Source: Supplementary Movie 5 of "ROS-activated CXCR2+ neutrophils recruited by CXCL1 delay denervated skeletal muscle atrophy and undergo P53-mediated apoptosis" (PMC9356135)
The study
The authors cut the sciatic nerve on one side in mice, which denervates the gastrocnemius (calf) muscle without directly injuring it. They ask whether neutrophils have any part in what follows in that muscle.

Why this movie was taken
It is one of a series of live recordings of the gastrocnemius at successive periods after denervation. This one is labelled Den(12-24h), meaning 12-24 h after denervation. The mouse is under isoflurane anaesthesia with the muscle exposed, imaged by spinning-disk confocal intravital microscopy. Blue: neutrophils, labelled with fluorescent anti-Ly6G antibody (1A8). Red: blood vessel walls, labelled with anti-PECAM-1 antibody given intravenously. The paper does not state the mouse strain for this movie; wild-type C57BL/6 is likely. Single panel, 96 frames. Scale bar 10 µm. There is no running clock; the frame interval is not given, and it is unclear whether the recording spans the whole 12-24 h period.

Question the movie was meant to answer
Are neutrophils present in the denervated muscle in this period, where are they relative to the vessels, and do they move or stay in place?

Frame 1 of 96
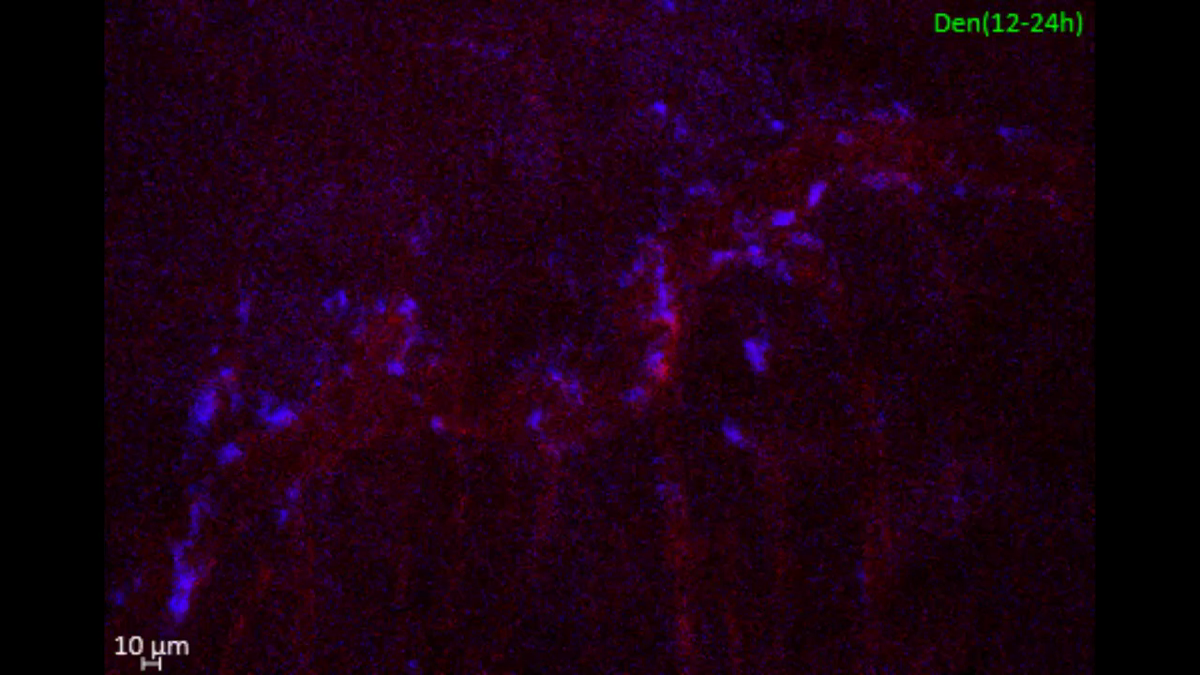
Neutrophils have already gathered in this calf muscle, whose nerve was cut at a distance 12-24 h earlier, and they are concentrated along its vessels. Dozens of Ly6G-positive bodies, many about 10 µm across and so single-cell sized, follow a broad, winding PECAM-1-lined vessel, some packed into short chains or clusters. That vessel is probably a venule, given its width and course; the faint parallel PECAM-1 streaks are probably capillaries running between muscle fibres.

In resting muscle, neutrophils mostly pass through with the blood and few stay. In other inflamed tissues, activated venular endothelium displays selectins and ICAM-1, so neutrophils roll, arrest, crawl and then cross the wall, partly through PECAM-1-bearing junctions. Denervation silences the fibres without wounding them, so the experiment asks whether lost nerve input alone can start this sequence. Surgical exposure for imaging could also recruit some cells, and this movie has no sham control.

Most neutrophils here lie on or beside the vessel, while a few sit apart from clear PECAM-1 signal. Those may have entered the tissue, but the endothelial label is weak and they could be inside unresolved capillaries. Elongated shapes hint at crawling or confinement in a narrow lumen; one frame cannot separate moving cells from arrested ones.

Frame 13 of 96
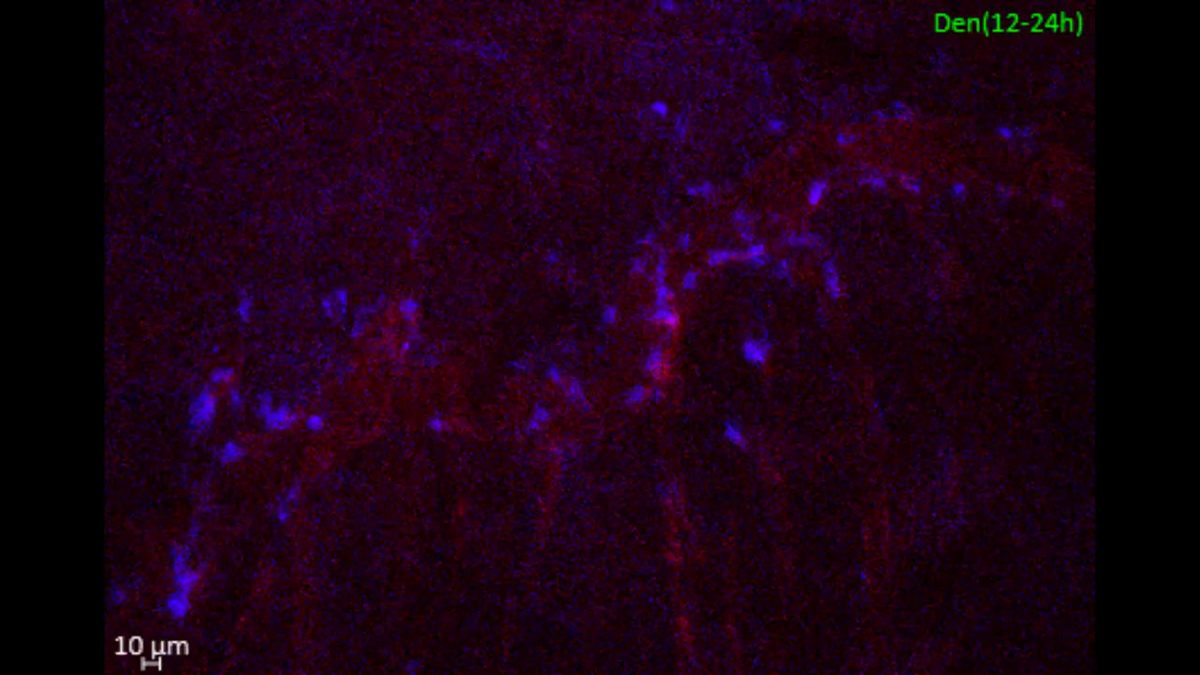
The neutrophils now separate into two behaviours: many hold their positions, while others travel along the vessel, as expected if firm adhesion and intravascular movement coexist. The elongated cell on the venule's inner bend, much of the cluster at its far end and the two isolated cells beneath the bend all stay put. Arrest elsewhere depends on β2 integrins gripping endothelial ICAM-1; these cells are probably held that way, although narrow capillaries could also trap them.

Near the bend, one bright neutrophil leaves its starting place at once and can be followed over frames 1-6 along the inner wall and into the vertical chain, about 90 µm in uneven steps. Between frames 8 and 13 another covers about 120 µm from the dip toward the far-end cluster. The two share a direction, which suggests that flow carries them. Ly6G-positive cells also come and go along a curved side path; one appears to move up it toward the venule, so it is probably a capillary draining into that vessel. Without the frame interval, rolling and crawling cannot be distinguished. The isolated cells' persistence does not prove that they have left the vessels, and no crossing of the wall is resolved.

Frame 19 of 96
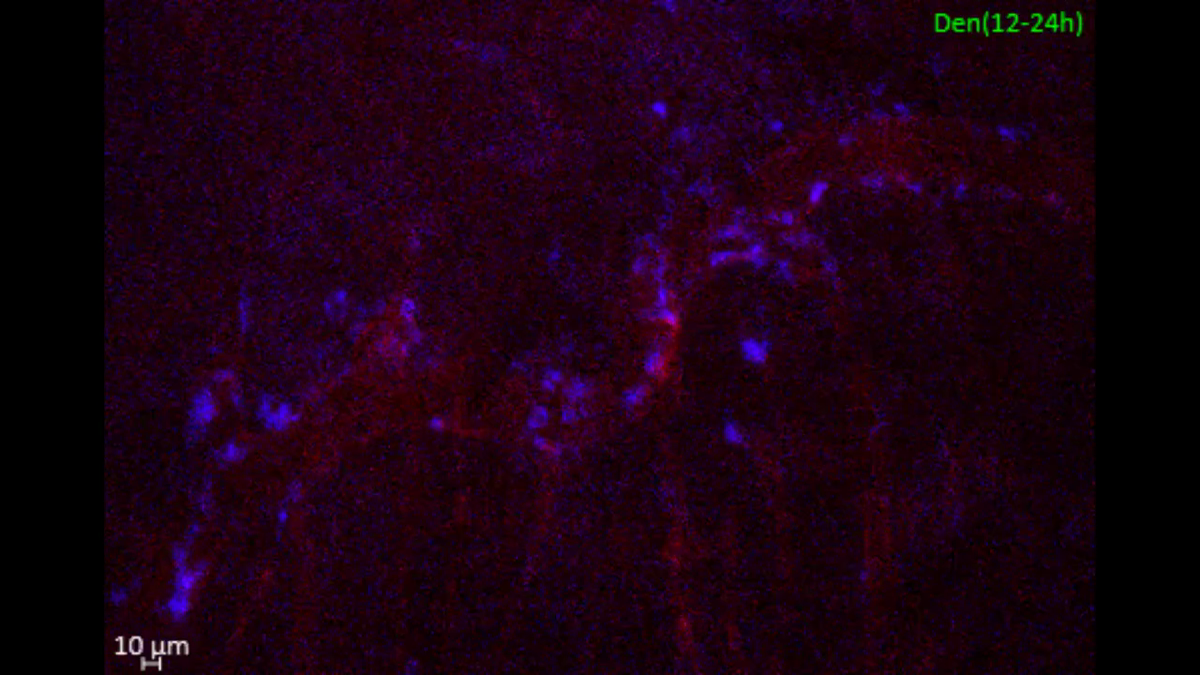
Neutrophils redistribute inside the vascular bed while the arrested ones keep their hold. The clearest change is where the venule dips before its bend. About three Ly6G-positive bodies lay there before, and in the last frame five or six form a loose group. The group is too new to show whether these cells have stopped or are only passing, and some could have moved into focus. Elsewhere, adherent neutrophils can slow others by narrowing the lumen and activating endothelium; this group may work that way.

Turnover runs both ways. A round cell that had reached the far-end cluster along the venule pauses beside it only briefly and is gone by the next frame or two, while its neighbours remain. The cell on the curved side branch fades from its place as bodies collect above the inner bend, but I cannot firmly link the two.

The long cell on that bend and both isolated cells beneath it still stay put, with only slight shape changes. Arrest therefore outlasts the exchange around them, and no neutrophil is seen crossing the wall.

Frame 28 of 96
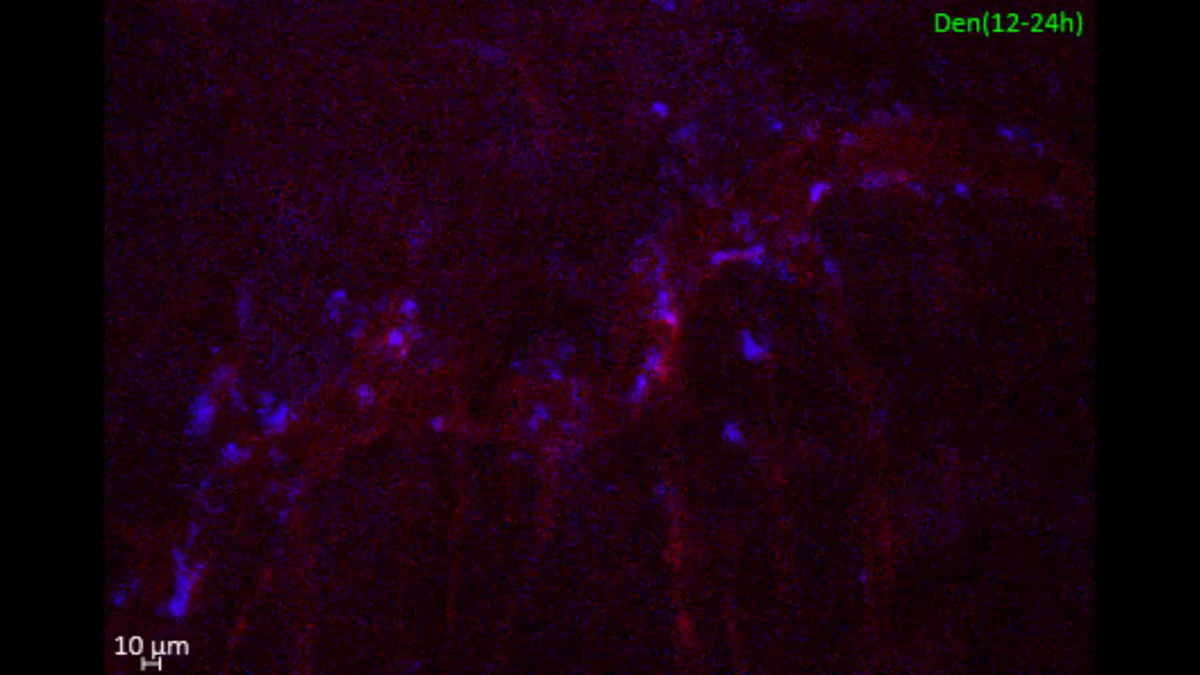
The loose group of neutrophils at the venule's dip breaks up, so most of those cells had only paused there. Five or six bodies shrink to about two or three within a few frames and do not rebuild. Weak or brief adhesion, perhaps selectin-based slowing, fits better than firm arrest, although loss from the focal plane could contribute.

Beyond the dip, several neutrophils pass along the venule toward the far-end cluster, two of them traceable through about four frames each, in the direction taken by earlier ones. One behaves differently. It appears on the vessel at frame 23, reaches a PECAM-1-rich patch near an existing cell at frame 24, shifts only about 10 µm there, and from frame 27 is a steady bright body. This is the clearest change so far from travelling to arrest, although the first step is inferred. Cells above the inner bend thin out.

The long cell on that bend and the brighter cell on the vessel just beyond it keep their places. The upper isolated cell changes from compact to elongated without clearly leaving its site, suggesting active cytoskeletal remodelling rather than an inert, trapped cell. No wall crossing is visible.

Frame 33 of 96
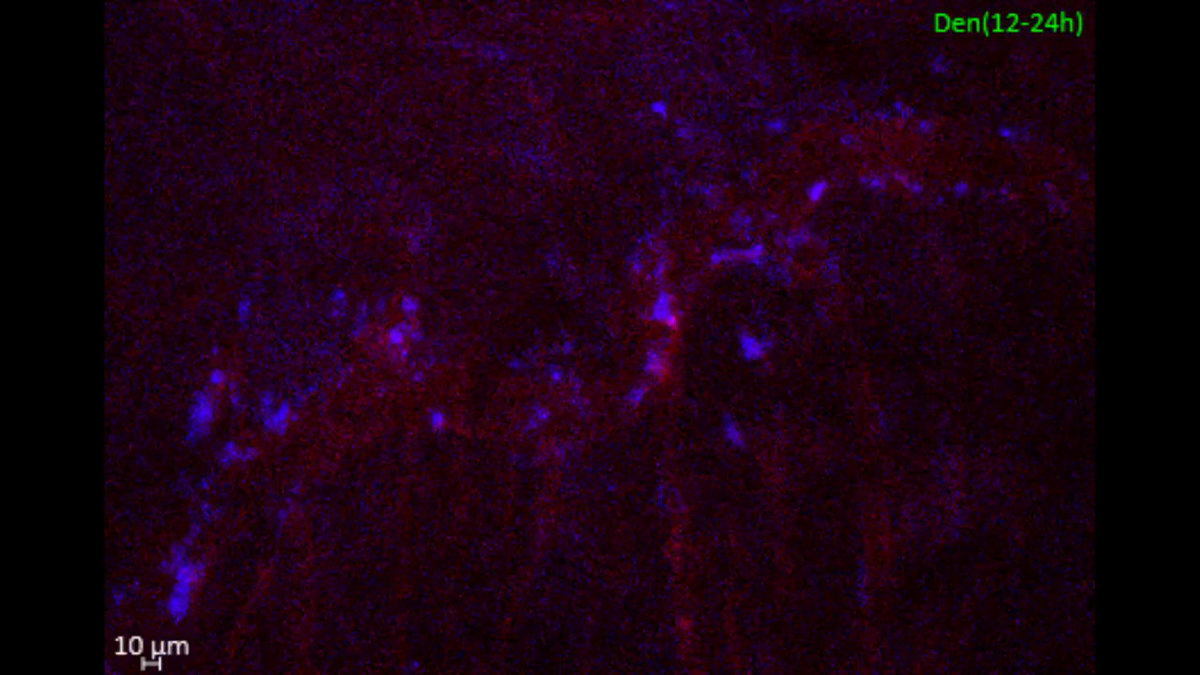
Neutrophils keep travelling along the venule past firmly held neighbours. One Ly6G-positive body on the vessel near the far-end cluster reappears about 30 µm closer to it one frame later, then can no longer be picked out. It is probably a single cell carried or rolling along the wall that passed on or merged with the cluster, though without the frame interval its speed is unknown.

In the vertical chain beside the bend, a larger body builds up over the last few frames just above the PECAM-1-rich patch there. A newly lodged cell is likelier than one climbing the chain, because the cells traced so far run down it, from the bend toward the dip. The lowest body keeps its place.

The lower isolated neutrophil stretches from compact to elongated and stays at its site, much as its upper neighbour did earlier. This fits actin-driven probing by an adherent cell, although changing focus could contribute. The long cell on the inner bend still holds its place, and no wall crossing is resolved.

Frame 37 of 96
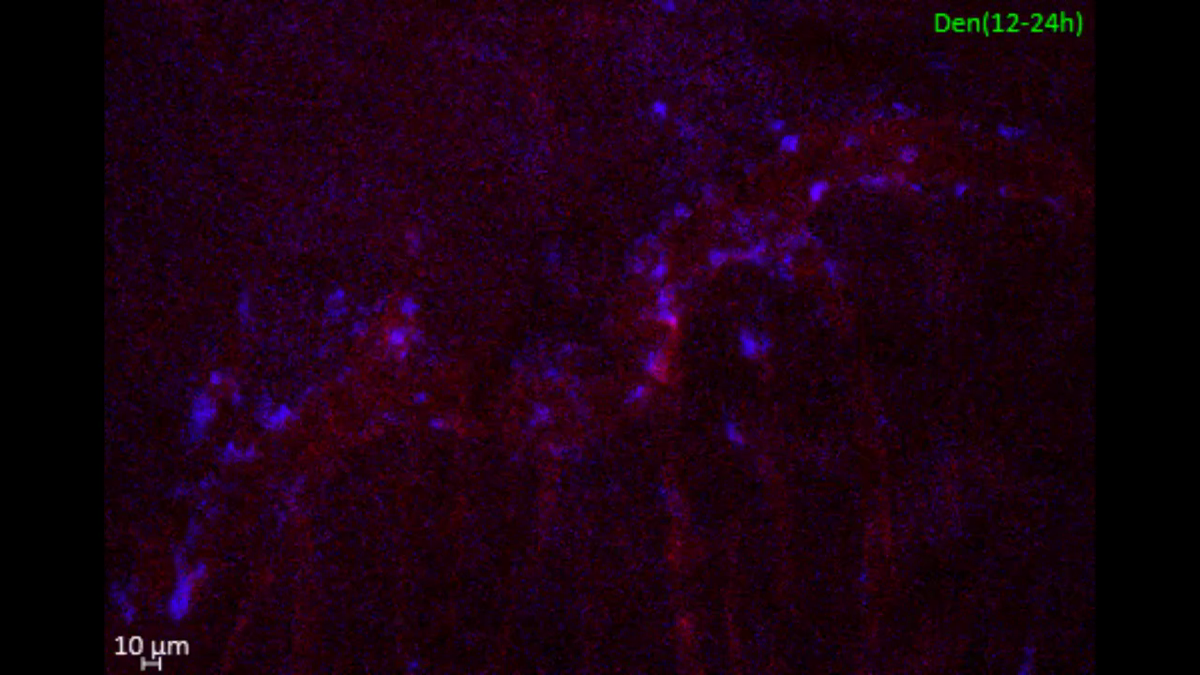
Neutrophils travel along the venule wall while others stay anchored, and one now gives clear evidence of slow, wall-bound movement. Along the venule's outer edge above the inner bend, a Ly6G-positive body advances in the same direction over successive frames, about 30 µm in steps of roughly 7-13 µm, toward the vertical chain. Such short, regular steps close to the wall fit integrin-dependent crawling or slow rolling better than free flow; the shared direction with earlier cells favours rolling, but the frame interval is needed to decide. A second body follows on the same edge farther back, and shifts about 15 µm in the same direction, past a stationary neighbour.

The large body above the PECAM-1-rich patch shrinks to a smaller remnant, leaving distinct a body about 20 µm up the chain that was already at that site. A visitor has probably left the group, so that build-up was partly temporary.

The far-end cluster shows a forked shape, by cell loss or reshaping. The long cell on the bend and both isolated cells hold, and no wall crossing is resolved.

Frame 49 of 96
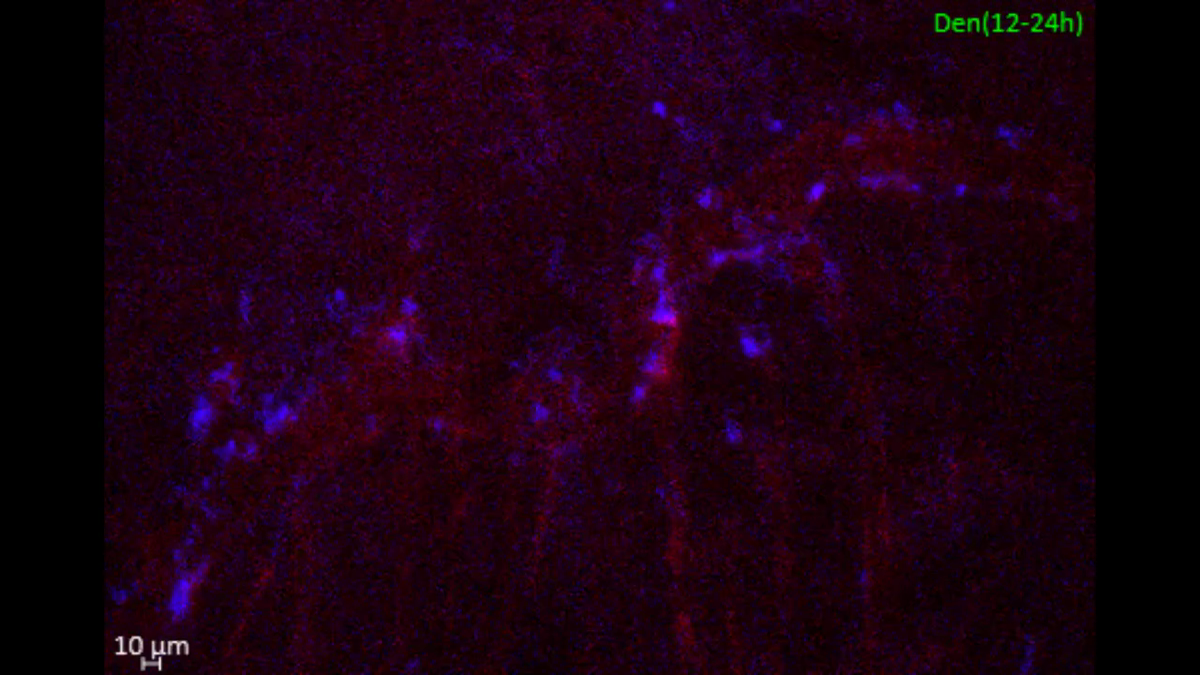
Neutrophils feed toward the vertical chain along both walls of the venule, while the anchored cells hold fast. On the outer wall the body last seen above the bend can be followed almost frame by frame. It rounds the wall in steps of about 13-25 µm, passes the outer side of the chain's top and moves on beyond it. Another visitor on that outer side pauses for a few frames before it, too, leaves.

On the inner wall one neutrophil approaches the anchored cell beyond the bend, slows to about 7-10 µm per frame as it passes, then quickens to about 14-18 µm above the long cell and reaches the top of the chain at frame 47. Contact with an arrested neighbour may therefore slow a cell but is not enough to hold it. The common direction on both walls favours flow-driven slow rolling, although crawling along the flow is not excluded.

At the far end, the forked cluster becomes more compact and an elongated body nearby resolves into two. The long cell on the bend and both isolated cells remain, the lower one now rounder. Their persistence fits firm adhesion or trapping, and no wall crossing is resolved.

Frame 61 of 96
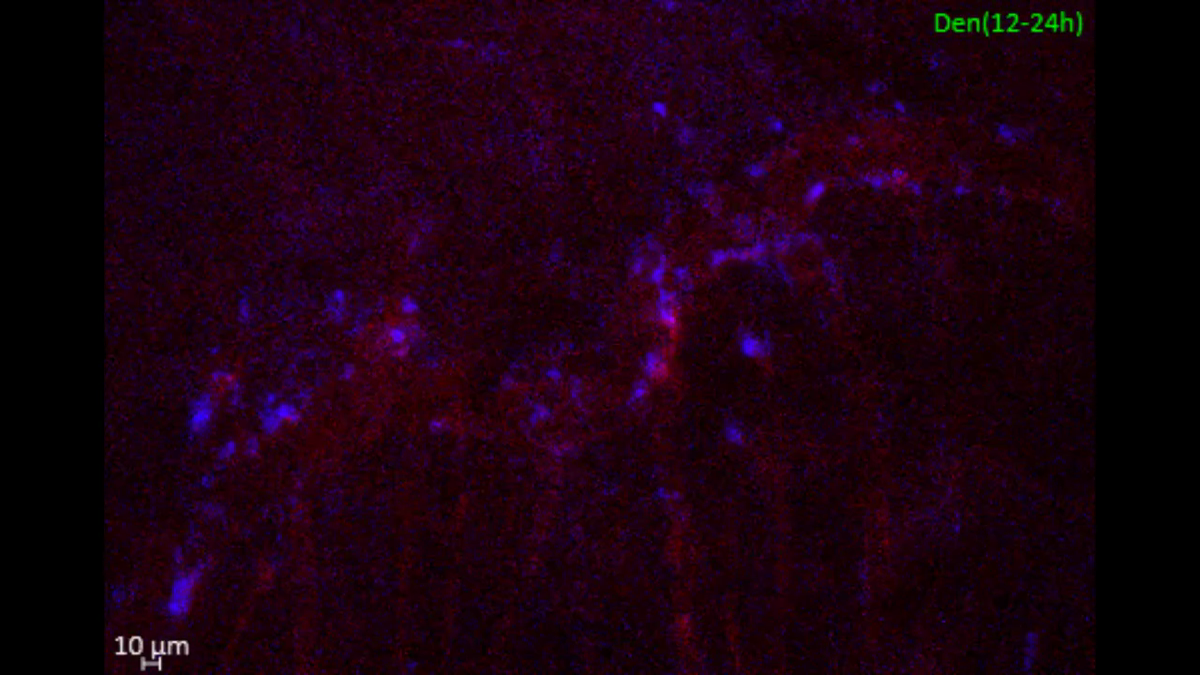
Neutrophils use both walls of the venule as routes, and two can now be followed as almost certainly single cells. The Ly6G-positive body on the outer wall above the chain advances by about 5-18 µm each frame, curving with the wall until it sits on the outer side of the chain's top at frame 56. It leaves within a frame or two, so this was a pause, not capture. A second neutrophil enters the same stretch later, creeping about 5 µm and then 12-13 µm per frame in the same direction.

On the inner wall, another neutrophil crosses above the long cell between frames 58 and 61 in steps of about 15-25 µm and reaches the chain. It may have entered from the curved side branch, though that start is less certain.

Common direction and contact with the wall fit slow rolling, in which bonds break and re-form under flow. Crawling guided along the endothelium remains possible without a frame interval. The long cell on the inner bend, the bright cell beyond it and both isolated cells keep their places, as does most of the far-end cluster. Mobile and arrested neutrophils thus share one vessel, probably because their adhesion differs in strength. No wall crossing is resolved.

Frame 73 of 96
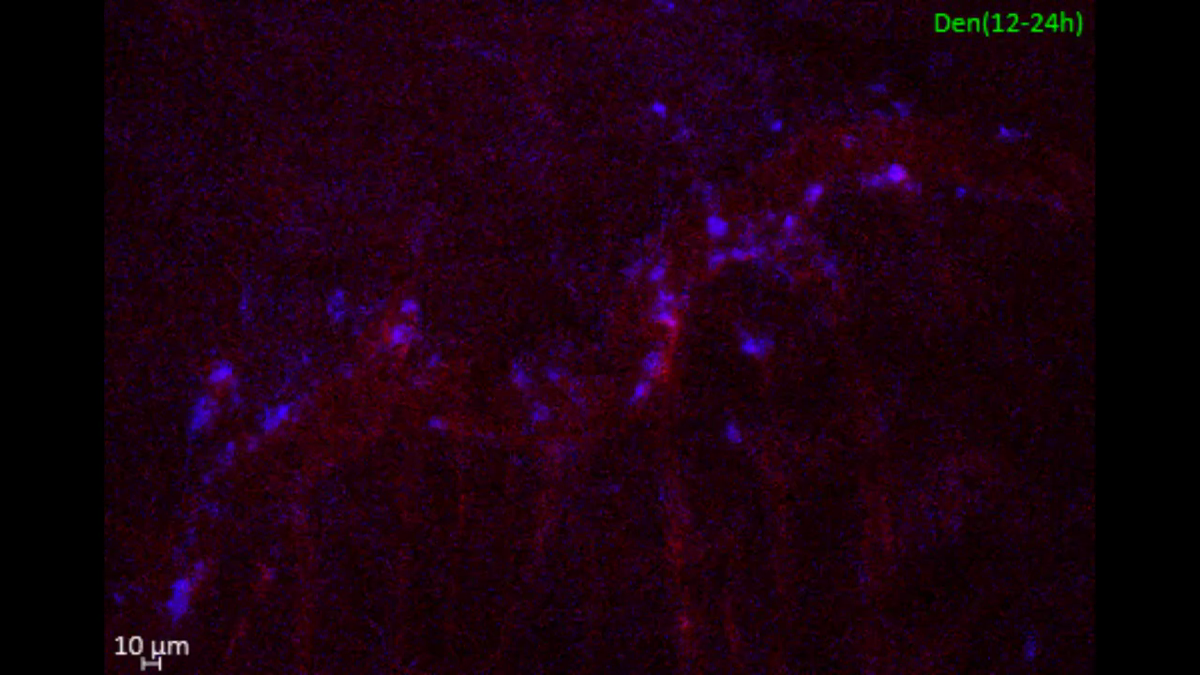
A neutrophil now appears to slow and lodge on the inner bend, a second good candidate for a moving cell becoming arrested. A Ly6G-positive body passes the anchored cell just beyond the bend, and a similar body next sits about 25-30 µm farther along, above the long cell. It then shifts only a few micrometres. A second body follows the same path two frames behind and joins it at frame 71, so the arched shape there is probably two cells; only one compact body is left afterwards, and which of the two stayed is unknown. Slow rolling giving way to integrin-mediated adhesion would fit this, as would contact with the long cell. The hold is still short.

Traffic along the outer wall continues. The neutrophil already on that stretch advances frame by frame to the outer side of the chain's top, rests there for about three frames, and is gone by the fourth.

A body brightens at the upper edge of the far-end cluster and stays. The long cell and both isolated cells hold, and no wall crossing is resolved.

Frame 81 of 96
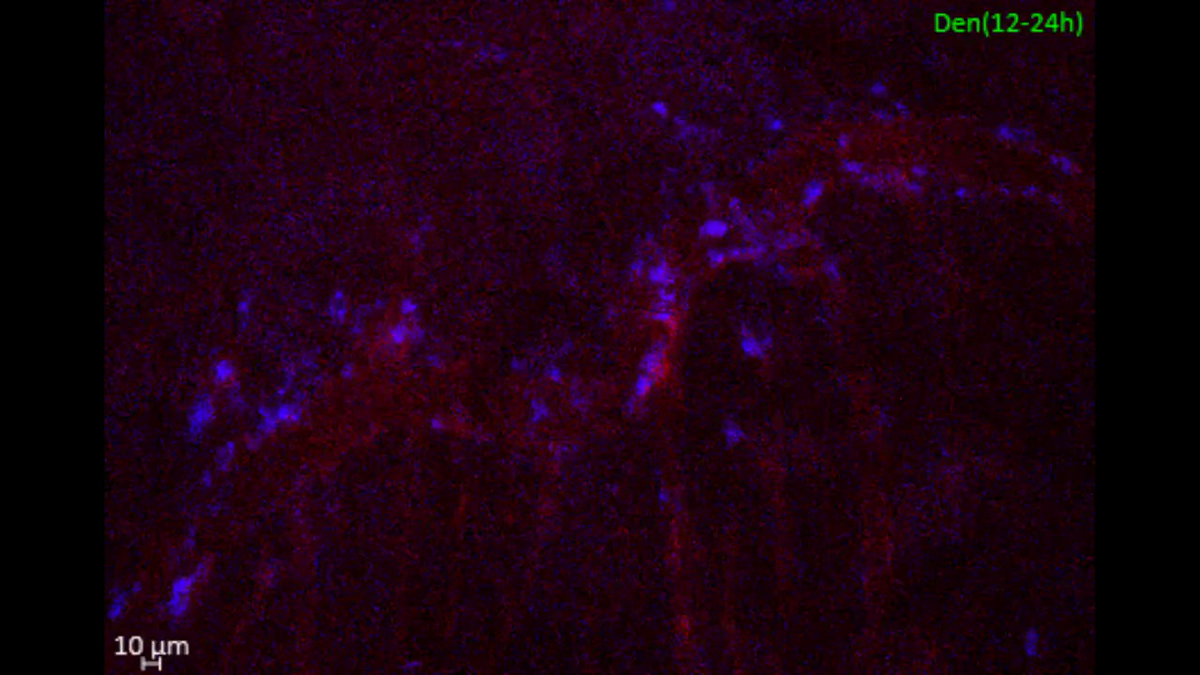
Neutrophils lodge on the inner bend while others stream past, which strengthens the earlier case for arrest there. A bright neutrophil just above the long cell occupies its place throughout, changing from rounded to flattened. One visitor rounds the anchored cell and merges with it at frame 76, enlarging it by about half. By frame 78 a smaller body buds off on the chain side, and over the next two frames it moves away toward the chain. Contact alone therefore does not capture passing cells, although an exchange of places between visitor and resident cannot be excluded. Stable integrin bonds probably separate the held cell from such visitors.

On the venule beyond the bend, the inner wall still feeds this site: two bodies in turn brighten there, and each next appears about 15-20 µm closer to the bend. A smaller body on the outer side of that segment stays for most of the interval. Groups at the dip and near the far-end cluster form and thin again, fitting brief adhesion.

The "long cell" intermittently resolves into two or three beads, so it may be a short row of neutrophils. Both isolated cells remain, the upper one reshaping, and no wall crossing is resolved.

